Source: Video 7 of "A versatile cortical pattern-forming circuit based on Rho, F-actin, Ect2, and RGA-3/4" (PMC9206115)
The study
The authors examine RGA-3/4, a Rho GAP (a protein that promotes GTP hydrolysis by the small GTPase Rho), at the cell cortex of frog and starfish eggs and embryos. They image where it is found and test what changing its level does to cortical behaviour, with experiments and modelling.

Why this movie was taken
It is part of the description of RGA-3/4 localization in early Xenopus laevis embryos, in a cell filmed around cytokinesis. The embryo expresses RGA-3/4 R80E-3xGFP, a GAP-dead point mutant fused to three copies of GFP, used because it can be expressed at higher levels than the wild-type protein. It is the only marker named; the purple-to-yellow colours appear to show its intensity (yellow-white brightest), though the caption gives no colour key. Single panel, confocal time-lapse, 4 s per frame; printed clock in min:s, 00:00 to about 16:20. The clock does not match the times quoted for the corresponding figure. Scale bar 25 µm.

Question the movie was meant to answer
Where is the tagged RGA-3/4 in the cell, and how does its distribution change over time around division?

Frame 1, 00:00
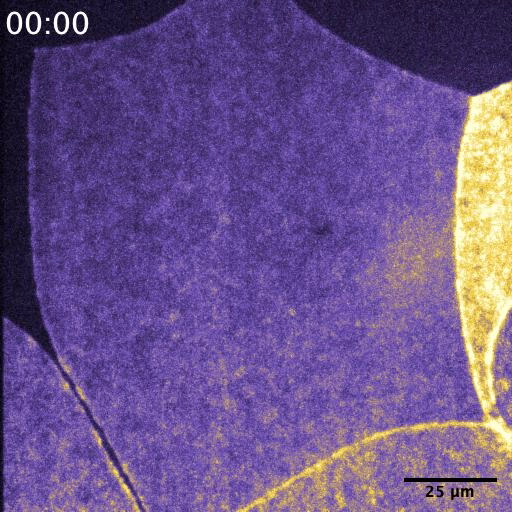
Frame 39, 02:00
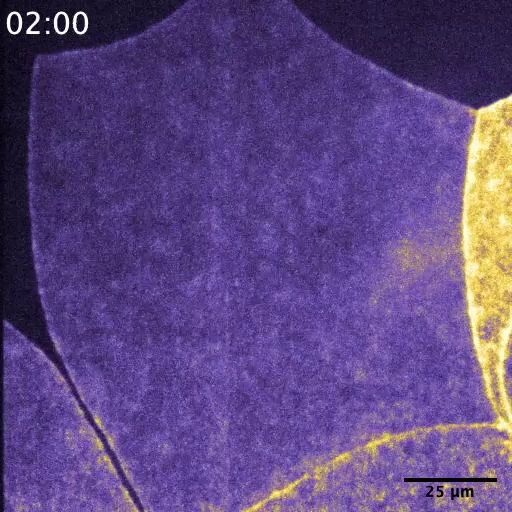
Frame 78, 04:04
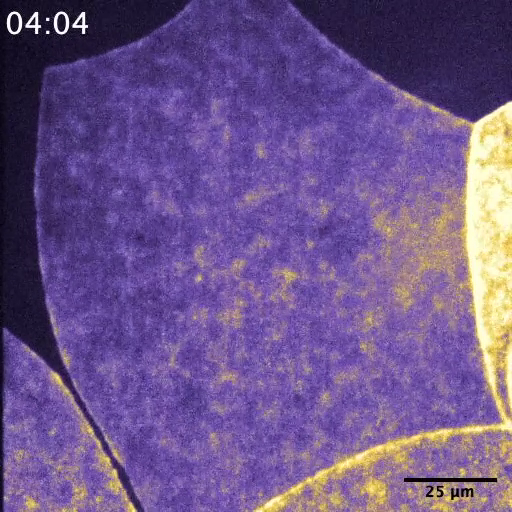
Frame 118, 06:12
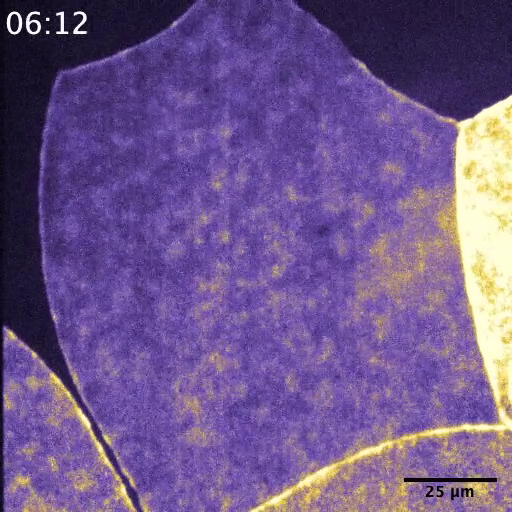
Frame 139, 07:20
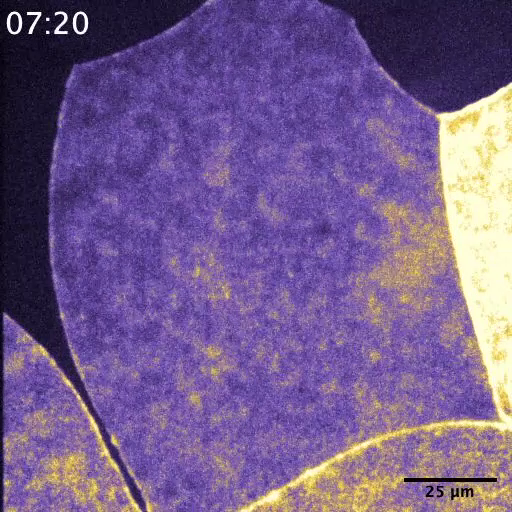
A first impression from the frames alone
RGA-3/4 appears on the cortex as a sudden centre-out burst. Seen: after two quiet minutes, RGA-3/4 patches appear at mid-cell from about 02:28. They cluster there at 02:44, cover a wider area by 03:12 and are scattered over the cortex by 04:04. The earlier measurement of the spread was about 1 µm/s. The rise is a one-off filling of the cortex rather than a repeating wave. Established: RGA-3/4 is nuclear in interphase in other frog embryos of this study and reaches the cortex at nuclear envelope breakdown. Inference: the cortex receives its Rho inhibitor as a pulse from a nucleus beneath this point, so the cell could have an early high-inhibitor centre and a low-inhibitor edge for about a minute. That transient gradient could itself bias where the first Rho-actin bouts start.

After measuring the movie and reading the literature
Rho inhibitor spills outward when the nucleus opens
In one frog embryo cell entering division, a Rho-switching-off protein appears first over the middle of the cell and spreads to its edge in about a minute, resembling four cells in the same paper's other movie where it visibly leaves the nucleus.

Limits first. The cell in Video 7 has no nuclear marker, no z-stack, and no Rho or actin channel, and its nucleus is never in the plane. The nuclear source there is inferred, and the proposed effect on Rho cannot be tested.

The burst itself is real in the one cell that could be measured. RGA-3/4 signal declines slowly for two minutes, climbs over mid-cell from about 2:10, peaks near 3:00, and reaches the edge later. The centre-edge difference jumps by 33 display units in 40 seconds, against at most 5 in the other periods tested. Half-rise runs from 147 s near the centre to 199 s at 50 um, roughly 1 um/s. Patch contrast rises first at the centre, then at the edge, so at least part of the signal lies in cortical patches.

A finite store being emptied fits best. From 4 to 28 um the signal overshoots its later level and falls while the edge keeps filling, and the cell-wide mean levels off.

Three measurements pull the other way. Straight-line arrival fits better than r-squared, as a front would give, although a release-diffusion model fits the time courses better than a constant-speed front, and neither reaches the noise. The left edge softens briefly during the rise, so a small focus or shape change may contribute; two other contours do not soften. The innermost 4 um peaks late.

The strongest support is Video 5, wild-type protein in a later embryo. In 4 of 4 nuclear openings examined, a visible nucleus empties into a spreading cloud and the dark cell outline then appears. At 11 s per frame the nearer rings are not separated in time. Cells brightening at the frame border were not scored. Video 6 starts too late to test.

The explanation, nuclear envelope breakdown, is already in the paper, which states that RGA-3/4 is nuclear in interphase and concentrates at the cortex following breakdown, citing Fig. 3B, this cell. Its 29:44 panel shows the burst, captioned as waves, and the kymograph plots the onset. The passages read do not describe the spread or the roughly 75-second gradient, an expected result of release beneath mid-cell. The nearest other result is nuclear cyclin B-Cdk1 release in starfish oocytes, with cortical consequences; nuclear exit of a Rho GEF and GAP at wave onset is known in Drosophila.

What is left is a measurement in one cell. The idea that the gradient biases the first Rho-actin bouts is untested conjecture. I score it low: true, but essentially explained by its own paper.

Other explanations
(1) Focus change or doming: about 5%. For: the left-edge profile softens during the rise (gradient 11.2 at 112 s to 7.9 at 160 s, 10.6 by 216 s), and the wider left-edge measure dips too (16.1 to 14.5 at 164 s, back to 16.1 at 188 s); the edge also shifts about 6 px by 240 s. So a brief focus or shape change at the same time is not excluded and could add to the overshoot. Against: no dip at the top-right or bottom-left contours; patch contrast doubles; the new plateau remains after sharpness recovers; Video 5 nuclei empty in plane, 4 of 4. The top-edge measure alternates cyclically and is not used. A z-stack is needed and does not exist.
(2) Self-propagating mitotic front switching on cortical binding, as sole cause: about 4%. For: near-linear arrival at about 1 um/s, while extract mitotic waves run at about 20-60 um/min (PMC7314552). Against: does not predict central overshoot or emptying nuclei. A front helping binding alongside release is not excluded.
(3) Excitable Rho-actin wave started centrally: about 1%. No second comparable centre-first jump in the tested times. No Rho or actin channel to test directly.
(4) Display, splice or bleaching artefact: below 1%. Background outside cells stays at 42-44.

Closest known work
Nearest: PMC9206115 (source, opened): same event and cause for RGA-3/4. Left as new: only a measurement of the spread (about 1 um/s, gradient about 75 s) in one cell.
PMC5636809 (opened): in starfish oocytes, nuclear cyclin B-Cdk1 released at breakdown forms a diffusive gradient that guides a surface contraction wave. Same principle; different protein, larger cell.
PMC10659369 (opened): Drosophila nurse-cell Ect2 and RhoGAP15B leave the nucleus for the cortex as actomyosin waves begin. Same kind of release; no centre-out filling found in the passages read.
PMC4359025 (opened, but only the search abstract and one passage seen): Pbl/Ect2 release from the nucleus at mitotic entry. Different regulator.
PMC7314552 (opened): mitotic waves start at nuclei; relevant to the front rival.

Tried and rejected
Arrival against distance: favoured a straight line over r-squared (rms 5.0 against 14.6 s), while the release-diffusion model fits the time courses better than a front; not decisive.
Edge sharpness as focus test: came out mixed. Left edge dips during the rise in both measures; top-right and bottom-left contours do not; top edge unusable.
Video 6 as a repeat: starts too late.
Effect on first Rho-actin bouts, nuclear marker, z-stack, import-deficient probe: cannot be run on these files.
Fitted D is not offered as a measurement: source depth, binding and display linearity are unknown.

